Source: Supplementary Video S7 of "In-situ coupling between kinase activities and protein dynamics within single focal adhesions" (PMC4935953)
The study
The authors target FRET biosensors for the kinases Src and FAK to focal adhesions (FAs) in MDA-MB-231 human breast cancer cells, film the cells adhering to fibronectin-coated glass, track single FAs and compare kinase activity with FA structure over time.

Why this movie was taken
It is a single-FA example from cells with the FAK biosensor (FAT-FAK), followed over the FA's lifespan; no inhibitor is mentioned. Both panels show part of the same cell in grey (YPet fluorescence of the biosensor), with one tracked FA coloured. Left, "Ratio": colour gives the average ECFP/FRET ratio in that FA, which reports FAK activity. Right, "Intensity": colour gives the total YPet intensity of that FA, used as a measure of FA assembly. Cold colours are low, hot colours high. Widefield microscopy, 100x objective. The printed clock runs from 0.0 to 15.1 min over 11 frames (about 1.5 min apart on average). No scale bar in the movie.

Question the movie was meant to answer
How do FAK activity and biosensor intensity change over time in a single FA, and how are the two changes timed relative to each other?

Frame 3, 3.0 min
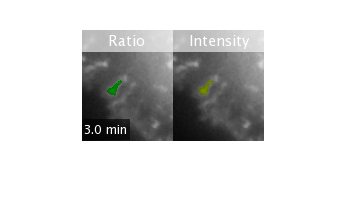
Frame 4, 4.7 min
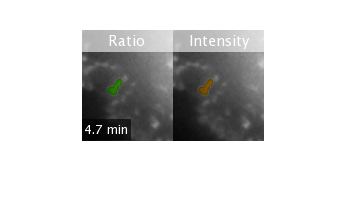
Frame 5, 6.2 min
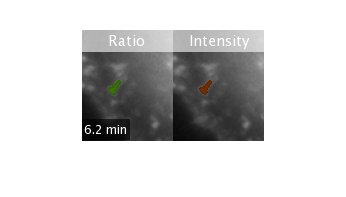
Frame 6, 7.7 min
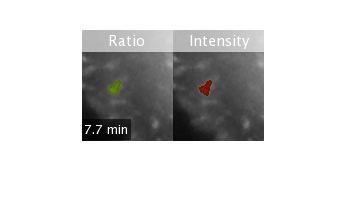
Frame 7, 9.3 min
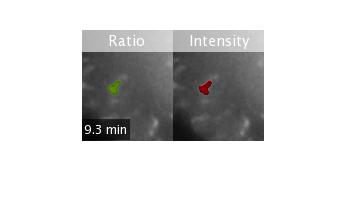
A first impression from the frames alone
The adhesion traces a loop: similar YPet load, opposite FAK activity state. Frames show: total YPet at 15.1 min is back near its 3.0 min level, yet the ratio is near its lowest at 3.0 min and at its highest at 15.1 min. Average activity is therefore not set by how much sensor is docked; it depends on the adhesion's history. Inference: an adhesion with the same scaffold load can be in a low-activity growth state or a high-activity loss state, perhaps because kinase accumulates, phosphatase access falls, or less phosphorylated sensor leaves first. A purely intensity-dependent ratio error would be expected to give similar ratios at similar loads, so the loop weakens that artefact. It does not exclude acceptor bleaching or a rising cytoplasmic share, which change with time.

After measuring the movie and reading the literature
Same adhesion size, different FAK activity reading
In one adhesion of one breast-cancer cell, the FAK activity reading was about 8% higher while it was shrinking than when it held a similar amount of sensor during growth, a difference already visible in the paper's own plot and not proven to be local FAK activity.

The decisive tests are missing: there is no non-phosphorylatable sensor, raw channel or surround ratio, so this movie cannot show that the loop is local FAK activity.

The loop itself is there, in one adhesion of one cell. Total YPet is 0.71 of scale at 3.0 min and 0.67 at 15.1 min, while the ratio goes from 0.50 to 1.0. Printed bars make that about 0.74 versus 0.80, an 8% change. The loop opens only in the last three frames. Displayed grey values put the last frame 25% below frame 3 rather than 4%, and suggest the coded totals are smoothed; since the ratio is flat between frames 2 and 3, the loop survives.

Repeats are thin. None of the four other movies shows it clearly. In S6 before inhibitor, two loss frames read higher than later frames of similar load, which one-way bleaching cannot explain. But the scale is clipped, the first loss frame barely differs from later regrowth, and in a later dip the ratio falls with load. Under PF228 the adhesion loses sensor while the ratio sits at the floor. S8, for Src, rests on two frames.

My leading reading, at about 0.45, is that sensor phosphorylation rises later than recruitment and is still rising as material leaves; out-of-step curves loop without memory. This matches the paper's 4.5 min lead in 30 adhesions. A test went against its simplest form: delayed load explains at most 72% of the ratio variance for delays up to 7 min, whereas time alone explains 77%. Two rivals matter. In Fig 2b the thin lamella reads hot while adhesions read cool, so a fading adhesion diluted by its surround would warm; adhesion contrast of 1.50 versus 1.51 argues against this only weakly. Fig 2c shows the whole-cell ratio rising about 5% per 15 min while spreading, which could supply much of the 8%. Acceptor bleaching is less likely, given flat YPet in another cell and the late jump, but is not excluded. An error set by brightness alone is unlikely.

The source paper already plots the two curves on shared axes (Fig 5e), draws the scheme and proposes FAK as the switch to disassembly. The nearest other paper, PMC12494029, finds FAK activity rising after adhesion area peaks, yet lower in shrinking rear adhesions. What remains is a re-plot. The first reader was right that sensor load alone does not set the reading in this adhesion. Dependence on history, and two activity states, are not shown.

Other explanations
1. Mixing with diffuse or background signal of higher ratio, about 0.22. For: in Fig 2b (FAT-FAK, 59 min) the thin lamella reads red while adhesions in it read blue/cyan, so a fading adhesion would drift hot; widefield; the cell edge moves past this adhesion; no local background correction found in the text read. Against: adhesion/surround brightness 1.50 vs 1.51 at matched frames, but this does not rule out a surround whose own ratio rises.
2. Whole-cell rise of the ratio during spreading, real but not local, about 0.15. For: Fig 2c, one cell, climbs from about 0.77 to 0.85 in 30 min, i.e. about 5% per 15 min against 8% here (read by eye); time alone fits 77% of S7 ratio variance. Against: plateau at 7.7-10.9 min then a jump; S6 ratio falls early.
3. Acceptor bleaching, about 0.10. For: only 8% is needed; interior dims 26%. Against: Fig S3a YPet flat for 20 min (another cell); late acceleration; S6 ratio falls then recovers, which one-way bleaching alone cannot give.
4. Intensity-dependent ratio error alone, below 0.05: similar loads give different ratios.
5. Selective exit of unphosphorylated sensor: no test here.

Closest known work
PMC4935953 (source, opened): same adhesion, both curves plotted, delays over many adhesions; only the explicit equal-load comparison is missing. PMC12494029 (2025, opened in part): FAT-targeted FAK sensor in fibroblasts; 58 leading-edge adhesions from 11 cells grow first with low FAK activity, which rises after area peaks; area correlates only 0.26 with FAK activity. Same dissociation of size and activity; differs in cell type, traction, bleach correction and FLIM, and it reports reduced FAK activity in shrinking rear adhesions, which is opposite to a high-activity loss state. PMC2934852 (passages opened): its introduction links FAK phosphorylation to disassembly; pervanadate work, no load curve. PMC10435235 (abstract only): early phospho-Cas later falls. Left as new: only the equal-load wording.

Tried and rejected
Jet colormap inversion rejected: colours are fully saturated and linear hue reproduces the Fig 5e endpoint. Fixed delay, first-order filter and cumulative load as explanations of S7: none clearly better than time alone. My earlier claim that S6 repeats the loop clearly was narrowed after a check. S6 under PF228 as a no-loop control: clipped at the floor. S4: no loss phase. Bleaching from frame brightness: inconclusive in a spreading cell. Literature: seven searches showed no activity-versus-load loop; limited to openly licensed papers.

